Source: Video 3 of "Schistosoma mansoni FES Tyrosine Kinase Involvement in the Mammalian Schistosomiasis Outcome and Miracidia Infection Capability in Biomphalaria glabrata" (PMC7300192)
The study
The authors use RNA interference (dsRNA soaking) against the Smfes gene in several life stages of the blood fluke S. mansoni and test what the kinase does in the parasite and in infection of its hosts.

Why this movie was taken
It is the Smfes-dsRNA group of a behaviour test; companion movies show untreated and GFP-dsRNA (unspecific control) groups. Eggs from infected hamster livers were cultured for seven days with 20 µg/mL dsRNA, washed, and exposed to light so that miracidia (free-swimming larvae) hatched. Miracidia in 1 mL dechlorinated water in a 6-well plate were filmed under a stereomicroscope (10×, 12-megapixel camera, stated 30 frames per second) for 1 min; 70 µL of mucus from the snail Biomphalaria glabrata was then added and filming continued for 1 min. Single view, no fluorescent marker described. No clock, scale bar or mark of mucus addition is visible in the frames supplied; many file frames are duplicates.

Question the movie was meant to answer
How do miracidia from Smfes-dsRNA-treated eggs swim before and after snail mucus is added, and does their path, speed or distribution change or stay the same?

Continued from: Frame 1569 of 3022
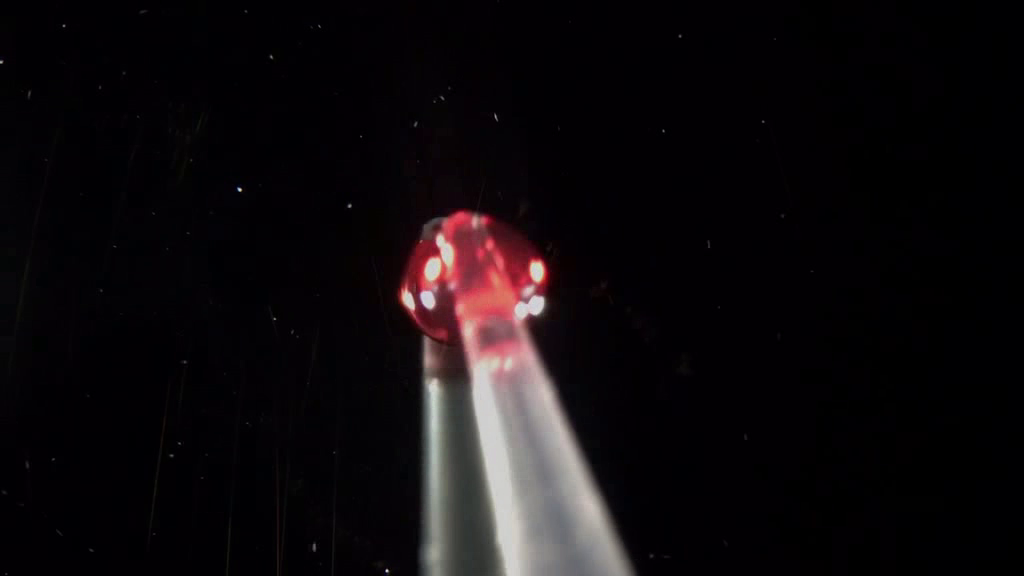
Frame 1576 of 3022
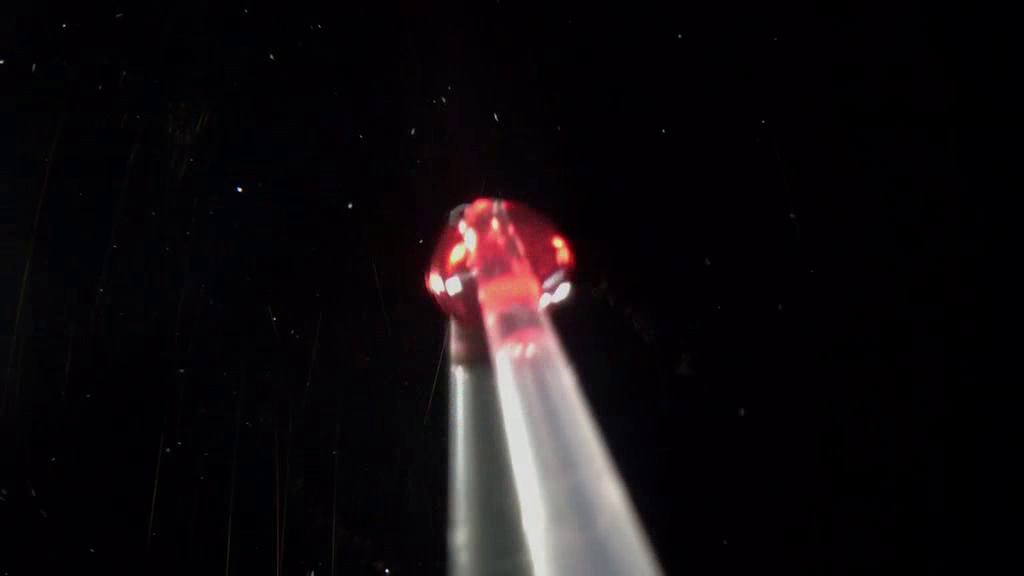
The larvae keep swimming on independent courses, and snail cue has probably still not reached their sensory papillae. The presumed mucus drop shifts sideways and slightly farther over the field with the pipette tip. Its outline is perhaps a little flatter but still closed, and no tint remains in the water it leaves. The flattening could mark first contact with the surface, but a change in tilt would look the same.

On the far side of the drop, one larva seems to advance toward the pipette side while another, farther back, runs the opposite way. Across the group, near the egg debris, a third also moves outward. Compact bodies between them hold their places, so beating cilia explain these paths better than stirring. Steps are about three body lengths, with no sign of slowing. The pipette's shift happens between adjacent file frames and then repeats, so speeds from this interval are unreliable. The compact body beside the drop was probably just uncovered, not attracted.

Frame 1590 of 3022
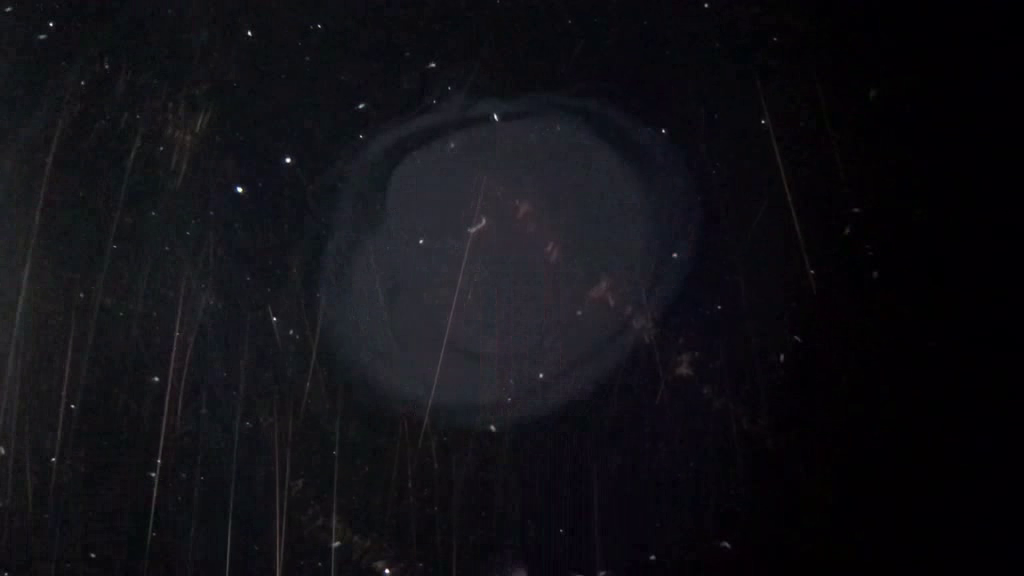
The larvae's water has now received the snail mucus: the rounded drop vanishes from the tip, leaving some tinted fluid inside, and the pipette then withdraws. This is the first sound marker for the post-mucus phase. A broad pale disc with a dark rim appears almost at once, far faster than glycoconjugates could diffuse. It is probably the mucus itself, carried outward as a thin sheet by the drop's impact or by surface tension, although a disturbed surface that bends light may add to it. Cue may therefore reach larvae under the sheet by flow, without waiting for diffusion.

The slow central body jumps outward as the drop disappears, then moves more gently, while its neighbour stays fixed. Most slow bodies around the disc also shift outward, so a push from the incoming fluid explains this better than sudden ciliary swimming, and the central body is probably a suspended particle or drifting egg.

Larvae remain scattered, with no gathering at the disc or its rim. More stand out because the image brightens. Stirring makes displacement alone unreliable, and it is too early to judge sensing after *Smfes* dsRNA.

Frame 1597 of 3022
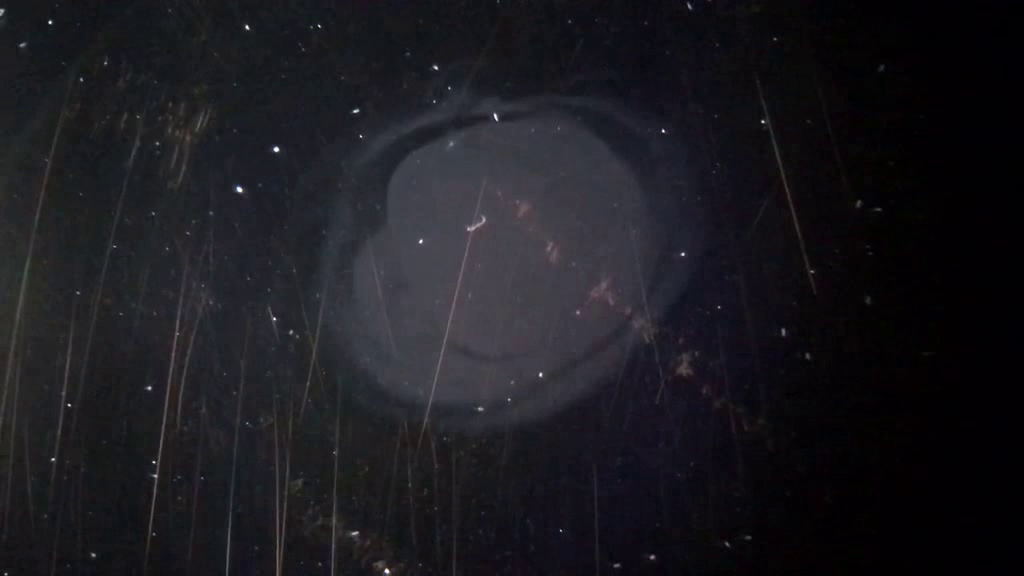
The larvae remain scattered and motile in the first moments after mucus addition, but the disturbed water still moves some of them. The slow central body keeps moving away from the delivery site while its neighbour stays fixed, so outward flow has not fully died down. A body beyond the far rim also shifts slightly outward, and current and swimming cannot be separated there.

One larva seems to move inward to the disc's near rim, against any simple outward push, which suggests ciliary propulsion if the match is right. One approach is not attraction: others take different courses and none gather, while bright compact bodies inside the disc hold their places. The disc keeps nearly the same outline as the image brightens, so the mucus sheet has stopped spreading for the moment. The extra faint spots probably reflect visibility, not recruitment. Host sensing after *Smfes* dsRNA still cannot be judged.

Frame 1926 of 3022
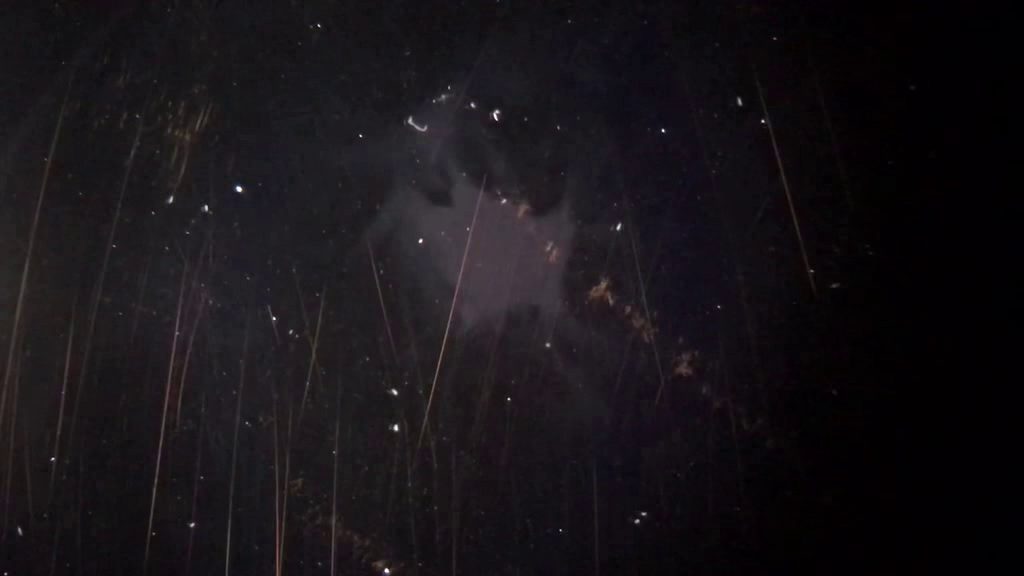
The larvae begin to change how they swim in the first 12–14 s after mucus delivery. Those still in view go at about two fifths of their earlier speed, and changes of heading above 45° rise from about one in fifteen to one in four. Slower ciliary progress with more turning is the local search that snail mucus peptides and glycoconjugates evoke in other work (PMC6358113). For the first few seconds slow bodies are also pushed outward, so part of this early effect could be stirring.

Moving larvae also thin out, from about 33 in view to about 15, with the low about 8–12 s after delivery. Fixed bodies outside the mucus keep their brightness, so dimming does not explain it. Larvae may have been swept aside, sunk or risen out of focus, or swum off.

The pale disc shrinks, quickly at first, into a ragged, faintly tinted patch with drawn-out tongues, so it is mucus that contracts or sinks while its edges mix into the water. A few larvae swim near its margin, and one loops slowly there. Another small body lingering beside the debris, and a curved strand that came with the mucus, only drift. The slow central body moves outward and apparently leaves the field, as decaying flow would carry it. No crowding at the source is visible.

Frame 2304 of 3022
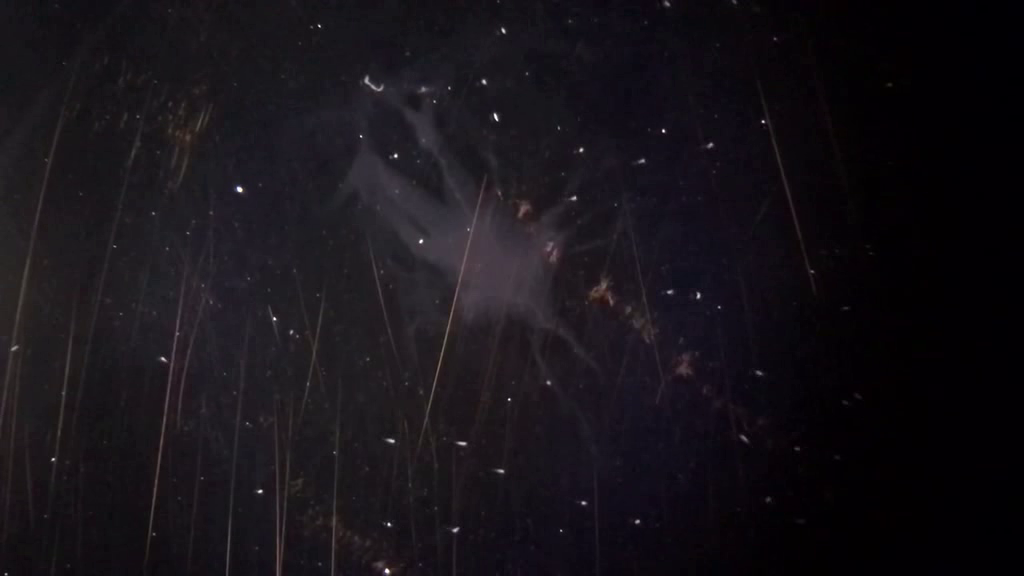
The larvae return to view and many now search rather than cruise, 24–29 s after mucus delivery depending on the true frame rate. Their number climbs back from the low. Only about four in ten keep the old cruising pace, against more than eight in ten before mucus, and large turns stay three to four times as common as then. The change does not wait for contact with visible mucus: some larvae far from the patch also bend or slow, so dissolved cue has probably spread beyond it, although lasting disturbance of the water is an alternative. Larvae near the patch are slower still, at about a quarter of the old pace.

Most visits to the notch and margin are brief, but at least one larva near the debris keeps looping at a fraction of cruising speed, travelling many body lengths for little net progress. The bright body inside the patch was fixed all along. So larvae from *Smfes*-dsRNA eggs can detect that something has changed, even without a dense gathering.

The mucus narrows and draws into persistent strands, as a cohesive glycoprotein gel would in weak flow, so any cue probably spreads unevenly. A tongue lengthens toward the outward-drifting curved strand. The small lingering body noted earlier creeps outward too, which makes passive transport likelier than local search.

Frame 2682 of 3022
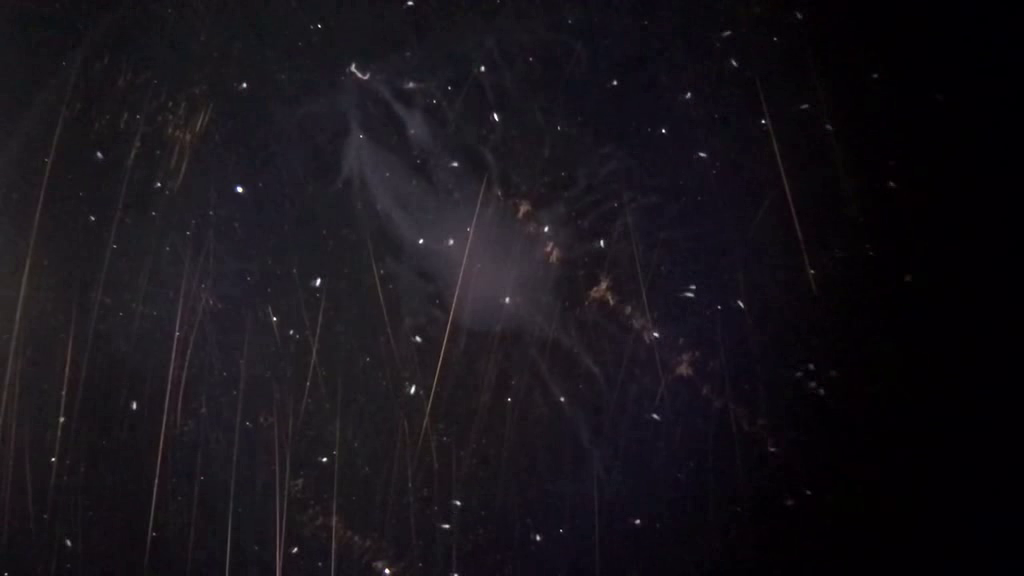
Individual larvae now brake as they enter the snail mucus and stay there, the clearest local response so far, 37–44 s after delivery. One comes in from open water at cruising speed, slows sharply in the notch, creeps down the narrower part and stops beside the fixed bright body. It then swings from side to side in place, so it is a live larva and not settled debris. A second crosses the far edge at nearly full speed, drops to about a fifth of it within a second, and loops slowly inside the broad part. A third, slow on arrival, swims in to the debris at the margin and nearly stops. More turning with slower ciliary progress would hold larvae at a host, as snail mucus does in other work (PMC6358113). Sticky or viscous mucus slowing them mechanically would look similar, though it would not explain why larvae outside also turn more than at baseline.

The mucus's internal gaps and fine outer strands blur, so its cue is probably mixing outward. Many larvae remain outside, including a loose group far beyond the debris, but their paths are now bent or looped too. Host sensing after *Smfes* dsRNA is therefore not abolished.

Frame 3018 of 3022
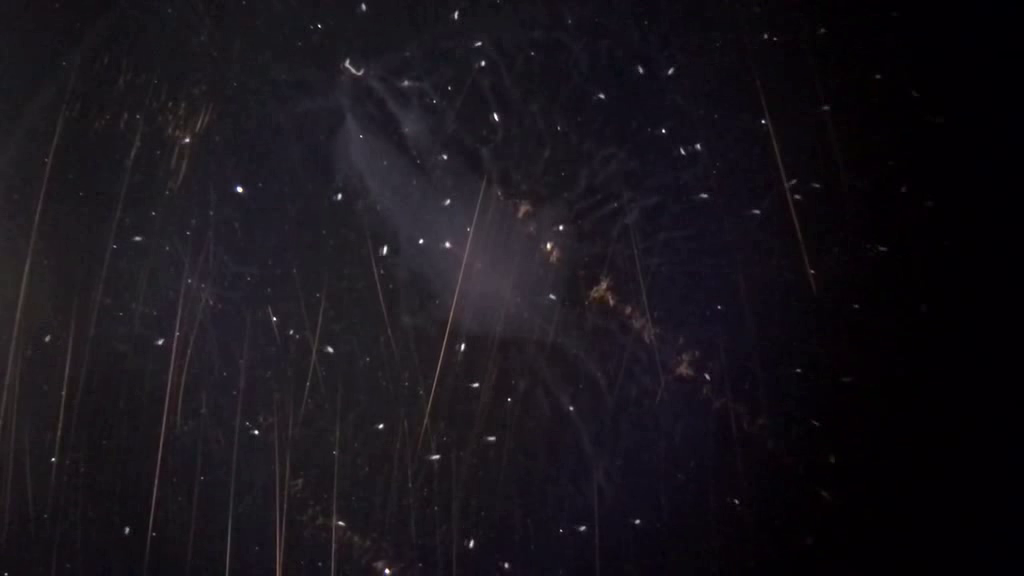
As the movie ends, 48–58 s after mucus delivery, the larvae are in a slow, turning search that persists in and around the snail mucus. Half the old pace is now typical, only a quarter still cruise, and nearly one change of heading in three exceeds 45°. The looping larva of the last note has stayed inside the mucus throughout and now reaches the one that lingers, still swinging, beside the fixed bright body. The larva that braked at the debris remains there, and another swims in, slows and turns next to it. Only the body on the outer strand drifts like a particle.

Moving larvae over the mucus have risen from about two at a time before delivery to five or six, from a tenth to a fifth of those in view. This is a modest build-up rather than a crowd, since most larvae are still outside, many of them looping locally.

Cilia-driven locomotion and a response to mucus thus both survive *Smfes* dsRNA. The untreated and GFP-dsRNA movies show the same slowing and turning, so this well gives no sign of weakened host sensing, though small differences, penetration at the terebratorium and the depth of knockdown are not tested.

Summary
Miracidia propel themselves with ciliated epidermal plates, spending stored glycogen while sensory papillae sample the water for snail cues. In other work, snail mucus, its glycoconjugates and a snail peptide make larvae swim slower and turn more, which keeps them near a host (PMC6358113). Times are given at the stated 30 frames per second; 25 would fit the planned two minutes better and lengthens them by a fifth.

From 0 to about 50 s (frames 1–1499), larvae from *Smfes*-dsRNA eggs cruised independently on nearly straight paths, at about 1.6–1.9 mm/s if a body is 150 µm. The pipette appeared at about 50 s, and its drop hung closed through frame 1576. By about 53 s (frame 1590) the mucus had spread as a pale disc, pushing slow bodies outward; it then contracted into a ragged, stranded patch that gradually blurred. Moving larvae in view fell by about half to a low near frames 1800–1900, then returned. From then on larvae swam slower and turned more. Several braked at or inside the mucus, and some stayed to the end at about 100 s.

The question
The movie answers this largely. Before mucus (frames 1–1576), over eight in ten tracked larvae cruised fast, and about one heading change in fifteen exceeded 45°. After delivery (frames 1597–3018), typical speed fell to roughly half, only a quarter to four in ten still cruised, and large turns rose to about one in four or one in three. Distribution changed modestly: the share of moving larvae over the mucus rose from about a tenth to a fifth, while most stayed outside. Frames 1926, 2304, 2682 and 3018 belong to this phase, and the continuous paths of single larvae between 2304 and 3018 show it best. The untreated and GFP-dsRNA movies show a similar change, to about half speed with more turning. So the response survives *Smfes* dsRNA here; one well per group, different magnifications and unknown knockdown leave room for subtle defects.

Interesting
Larvae brake within about a second of crossing into the mucus, and some then swing or loop in place. I am sure of the braking, less of its cause: chemosensory control of cilia or plain viscosity. A viscosity-matched gel lacking snail cues, and filtered soluble mucus without gel, would separate these.

Larvae well outside the visible mucus also slow and turn. This suggests a dissolved cue that outruns the gel, but stirring by the added drop has not been excluded, and none of the three movies adds plain water. A water-only drop of the same volume, with labelled mucus to map the cue, would test this. Confidence is moderate.

Moving larvae thin out for several seconds after delivery and then return. The GFP-dsRNA movie shows a similar dip, the untreated one does not, so it may depend on how the drop spreads rather than on treatment. Larvae could be swept aside or carried out of focus. I am fairly sure of the dip, unsure of the cause; filming from the side and over the whole well would show where they go.

